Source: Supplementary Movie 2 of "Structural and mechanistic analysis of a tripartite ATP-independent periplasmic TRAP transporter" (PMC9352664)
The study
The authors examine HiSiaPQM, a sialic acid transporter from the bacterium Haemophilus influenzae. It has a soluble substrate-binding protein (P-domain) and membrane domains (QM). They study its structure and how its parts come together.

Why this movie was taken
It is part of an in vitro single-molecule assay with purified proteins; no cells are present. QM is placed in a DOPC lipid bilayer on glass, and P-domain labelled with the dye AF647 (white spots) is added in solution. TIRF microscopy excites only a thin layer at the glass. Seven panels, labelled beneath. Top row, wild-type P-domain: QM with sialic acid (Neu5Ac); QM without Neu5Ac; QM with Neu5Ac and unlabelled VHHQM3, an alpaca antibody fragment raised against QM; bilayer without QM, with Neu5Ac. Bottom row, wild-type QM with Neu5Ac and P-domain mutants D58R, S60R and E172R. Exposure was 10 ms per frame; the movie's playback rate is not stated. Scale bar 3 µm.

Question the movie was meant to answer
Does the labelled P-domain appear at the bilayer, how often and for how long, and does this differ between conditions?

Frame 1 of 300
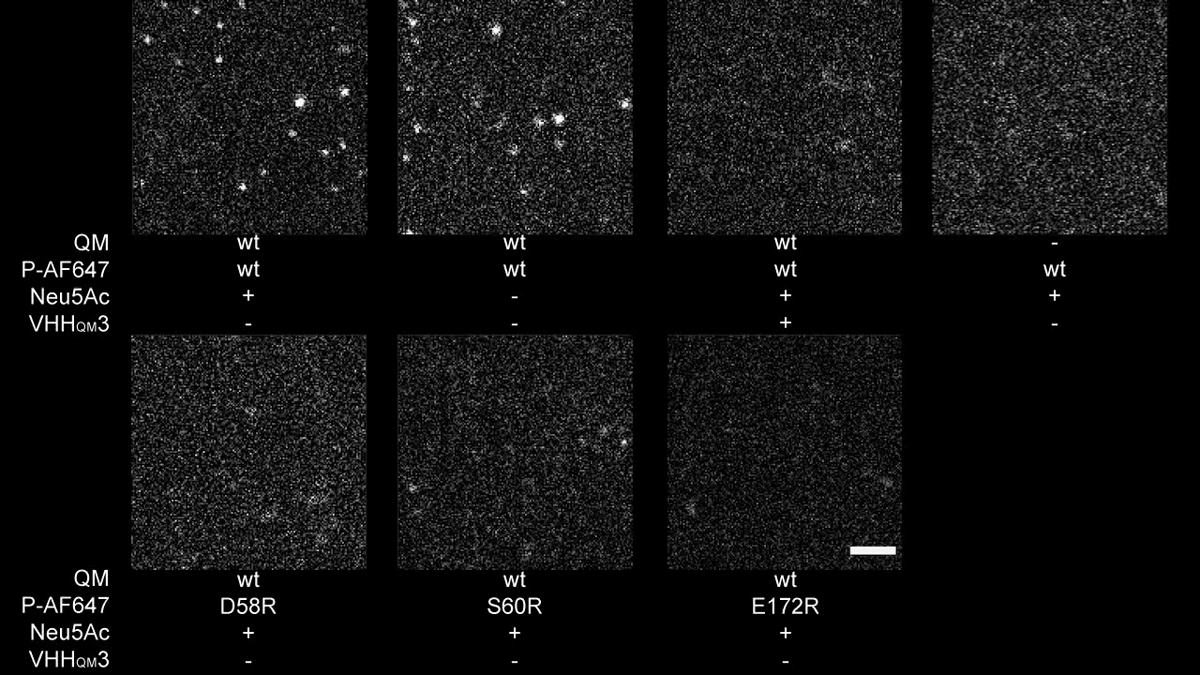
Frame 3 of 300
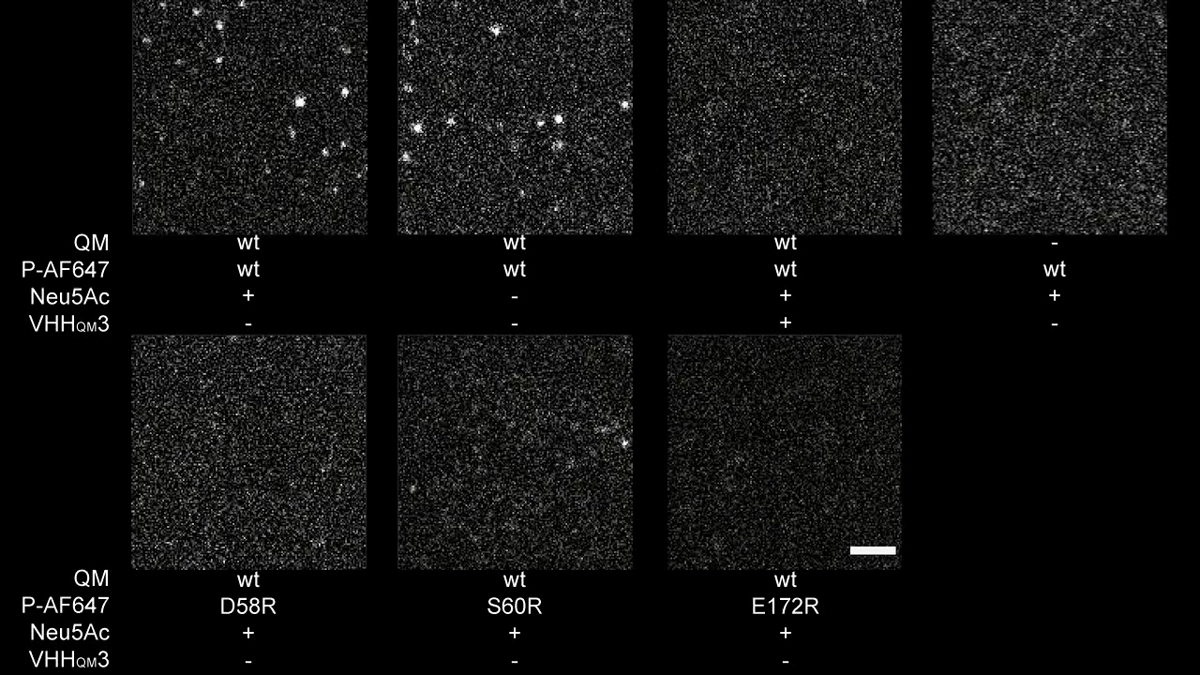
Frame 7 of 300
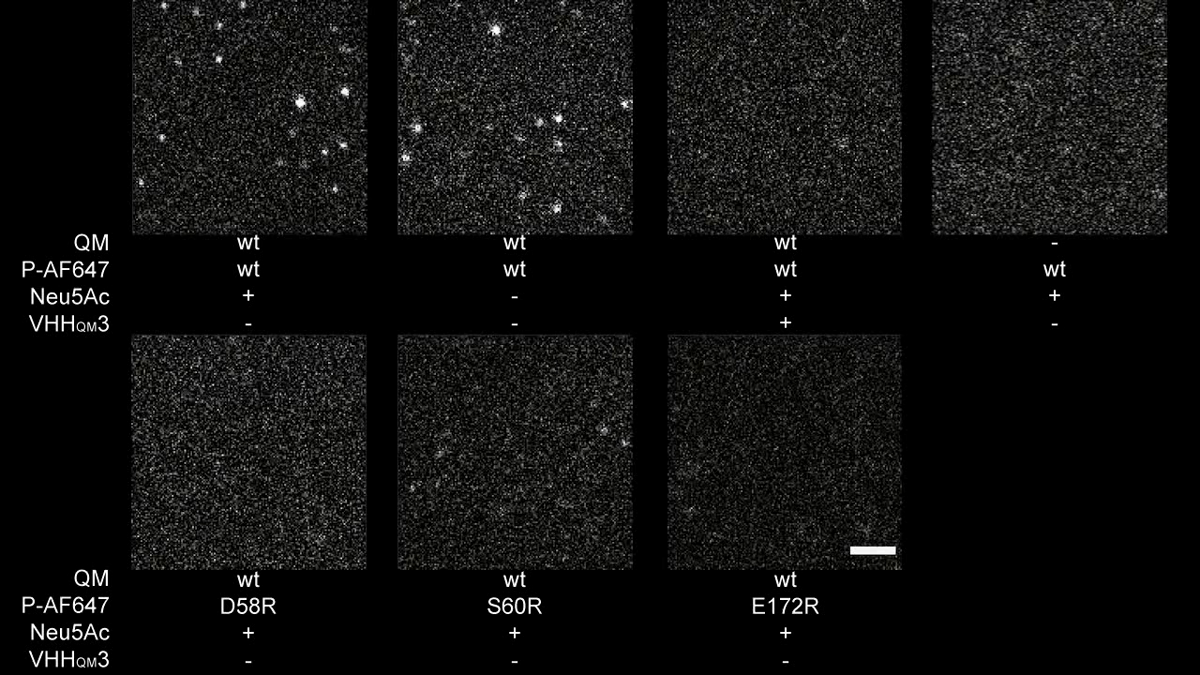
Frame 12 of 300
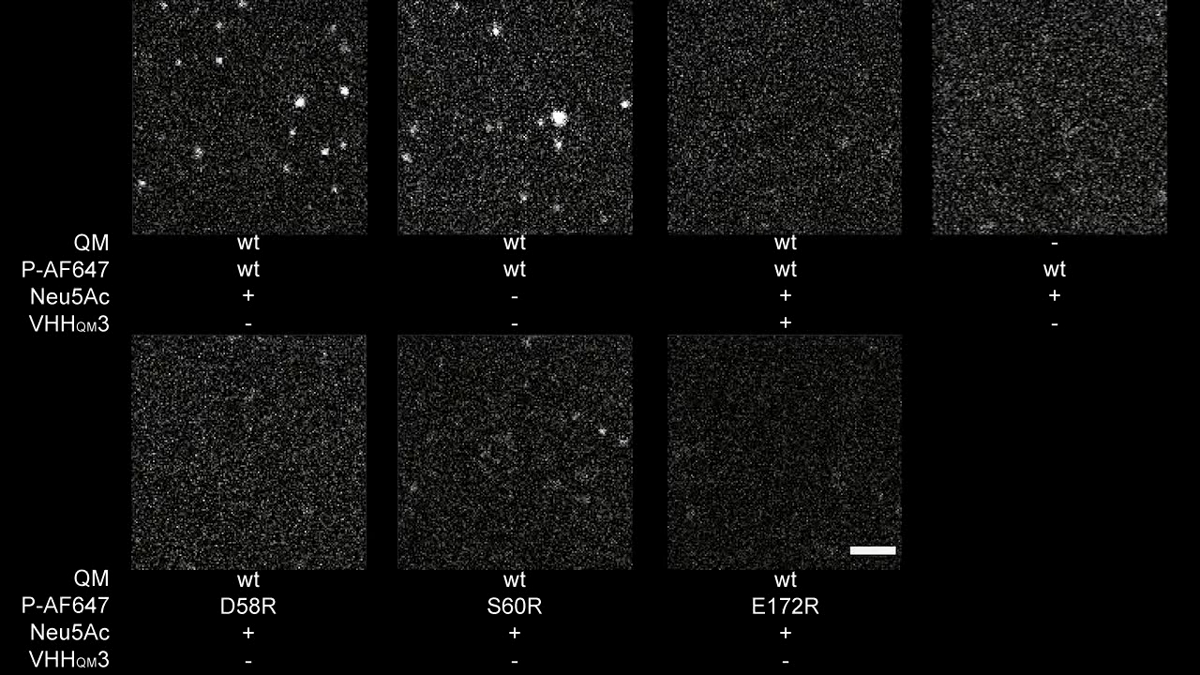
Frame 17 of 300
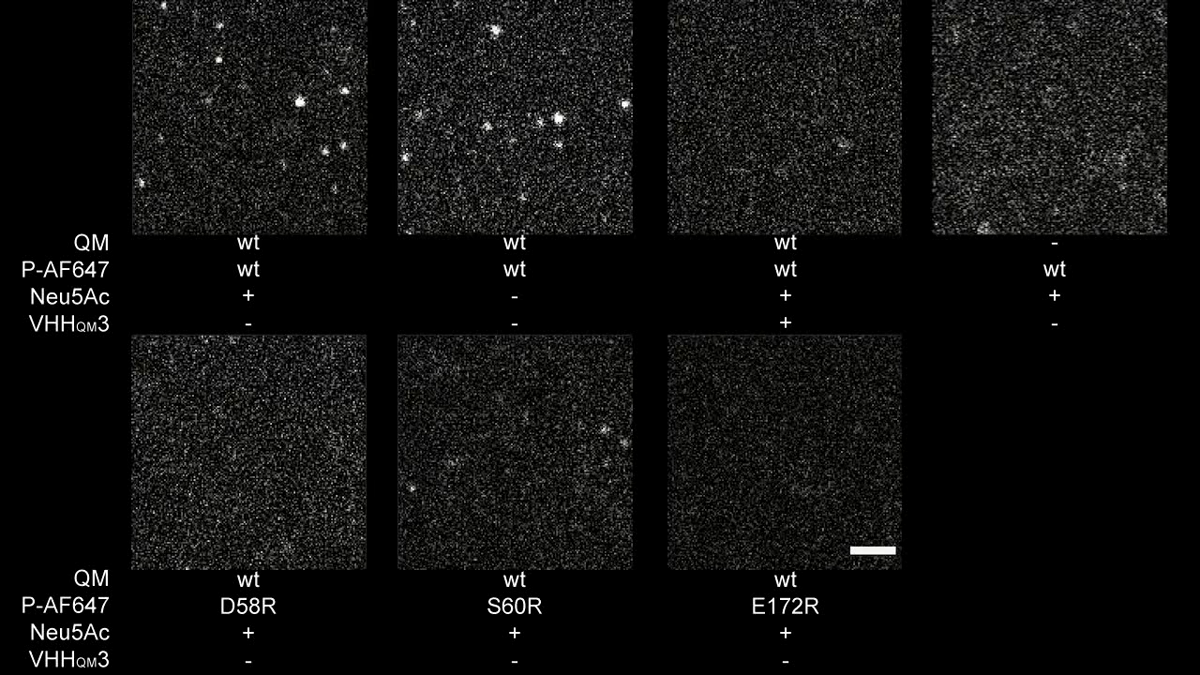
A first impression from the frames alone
An apo P may switch from anchored to mobile while still attached to the bilayer. Seen: a compact spot sits at nearly one place from frame 1, creeps by about half a micrometre or more between frames 26 and 112, and is still there around frame 129. From about frame 137 a spot in the same area is displaced in successive sampled frames. It wanders with pauses (frames 171-188 and 206-214) and larger shifts (214-222, 223-231), ending a few micrometres away by frame 240 before it is lost. The notes treat the late mover and the early fixed P separately. Inference: if these are one particle, it stayed attached for over 2 s and was released from an anchor without leaving the membrane. QM could have come free of the glass while carrying P, or P could have left QM and kept sliding on lipid. An apo P that stays on the membrane would search for QM in two dimensions. Weak points are the faint, ambiguous signal at frame 146 and the possible hand-over between molecules.

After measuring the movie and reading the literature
One transporter partner unsticks yet stays on membrane
In one of 15 long tracks in this panel, a single fluorescent sialic-acid-binding protein, without added sialic acid, sat almost still on an artificial membrane, then abruptly began moving about forty times faster in the membrane plane before it was lost; what released it is untested.

The question is whether a P molecule, without added sialic acid, that seemed stuck to the bilayer became mobile without leaving it. For one particle, the answer in the pixels is yes. It is one of 15 long tracks in this panel; no repeat was validated in the other movies. What it was anchored to, what released it and what it rode on are untested: there is no QM channel during P imaging and the frame interval is not stated.

A spot near the lower edge can be followed from frame 1 to 243. Four frames are weak and the largest step is 0.8 um; shuffled frames do not give comparable paths. It creeps 0.6 um early on while its neighbours stay put. Between frames 135 and 136 the rms step rises from 0.09 to 0.39 um, with likelihood gain 175 against 29 for permuted steps. It later slows around 192-221 and speeds up again, but those changes fall below the same permutation level. It is lost after 243.

Hand-over between molecules is unlikely. The anchor goes dark on release, no competitor is nearby in the frames before, and clear arrivals are rare enough that coincidence is 0.03-0.2% before allowing for selection. The spot widens when moving and narrows when it slows, as motion blur would give. Against this, total flux drops 21% in the first fast stretch, though it recovers.

Displacement and blur suggest about 2-4 um2/s, the former at a 10 ms interval. Labelled QM is almost static here, and membrane proteins elsewhere are mostly immobile on supports and move at 0.8-2 um2/s when free. Brief fast tracks occur without QM, though faster still, and a longer one with VHH-blocked QM. I favour P sliding or hopping on lipid after leaving a fixed site, at about 50%. A loose QM carrying P fits the creep; a sticky non-specific P also remains possible. The slow pause overlaps a site used earlier by another P, but it drifts 0.4 um and the match is post hoc.

The review file mentions occasional longer mobile trajectories, perhaps serial binding to several QM. Supplementary Fig. 19b shows three separate coloured tracks at this particle's positions; since each track counts as an interaction, one visit was possibly counted three times. The nearest paper opened, the group's 2024 study, reports highly mobile locked-closed SiaP and proposes quick re-binding. Left as new is one wild-type particle, without Neu5Ac, caught switching. Two-colour imaging and many more no-QM events would decide.

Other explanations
(a) QM carrying P came loose from the glass: about 25%. For: 0.6 um creep before release and drift during the pause. Against: QM mostly immobile; high speed for an integral protein near glass. Untested, no QM channel. (b) Sticky, misfolded, or detergent/lipid-associated labelled P held at a bilayer defect, unrelated to QM: about 20%. For: mobile tracks without QM and with VHH-blocked QM. Against: no mobile or immobile track of 24 or more frames without QM; its flux (5704) lies within the range of other spots. (c) Hand-over between two molecules: about 3-5%. For: the 21% flux drop at release. Against: appearance rate 1.3e-4 per um2 per frame, from 9 clear arrivals, gives 3e-4 (0.47 um, +-1 frame) to 2e-3 (1 um, +-2 frames) before allowing for selection of this spot; brightness recovers later. (d) Drift or focus change: under 1%; neighbours steady, width recovers. (e) Hops through solution shorter than one exposure cannot be told from sliding; counted within the main explanation.

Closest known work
Nearest, opened: PMC10774421 (same group, 2024). Disulfide-locked CLOSED SiaP shows a significant highly mobile fraction that stays in the membrane plane longer than wild type, with quick re-binding to another QM proposed. Same: mobile P in the membrane plane and the re-binding idea. Left as new: one wild-type P without Neu5Ac followed through an anchored-to-mobile switch; no such single track is described in the passages read. PMC9352664 (source, opened): mobile tracks noted in general in the review file. PMC11192074 (opened, passages): protein mobility on supported and free bilayers, a speed reference only. PMC11585616 (opened, passages): nothing on membrane mobility found. PMC9971032, PMC10942642, PMC12075633: seen in search only, not opened.

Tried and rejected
The first track was captured by the bright pair and re-run with that area masked (a check superseded by). The linker flagged 13 of 119 tracks as switchers; many are spots whose fast segment shares its centre with the slow one, as fading or noise linking would give, so no switching rate is claimed. Two (D304A frames 1-63, D521A frames 1-115) have displaced fast ends but falling signal and stay unresolved. Shuffled controls gave as many or more mobile tracks in several panels, including this one (17 shuffled vs 8 real tracks, though 135 vs 379 frames), so panel-level mobile counts are not used. +Neu5Ac gave 0 mobile tracks in the strict filter, but one panel per condition cannot support an apo-specific claim. Drift, repeated frames, saturation (0.09% of focal pixels) and focus loss rejected. A fixed second QM site is not established.

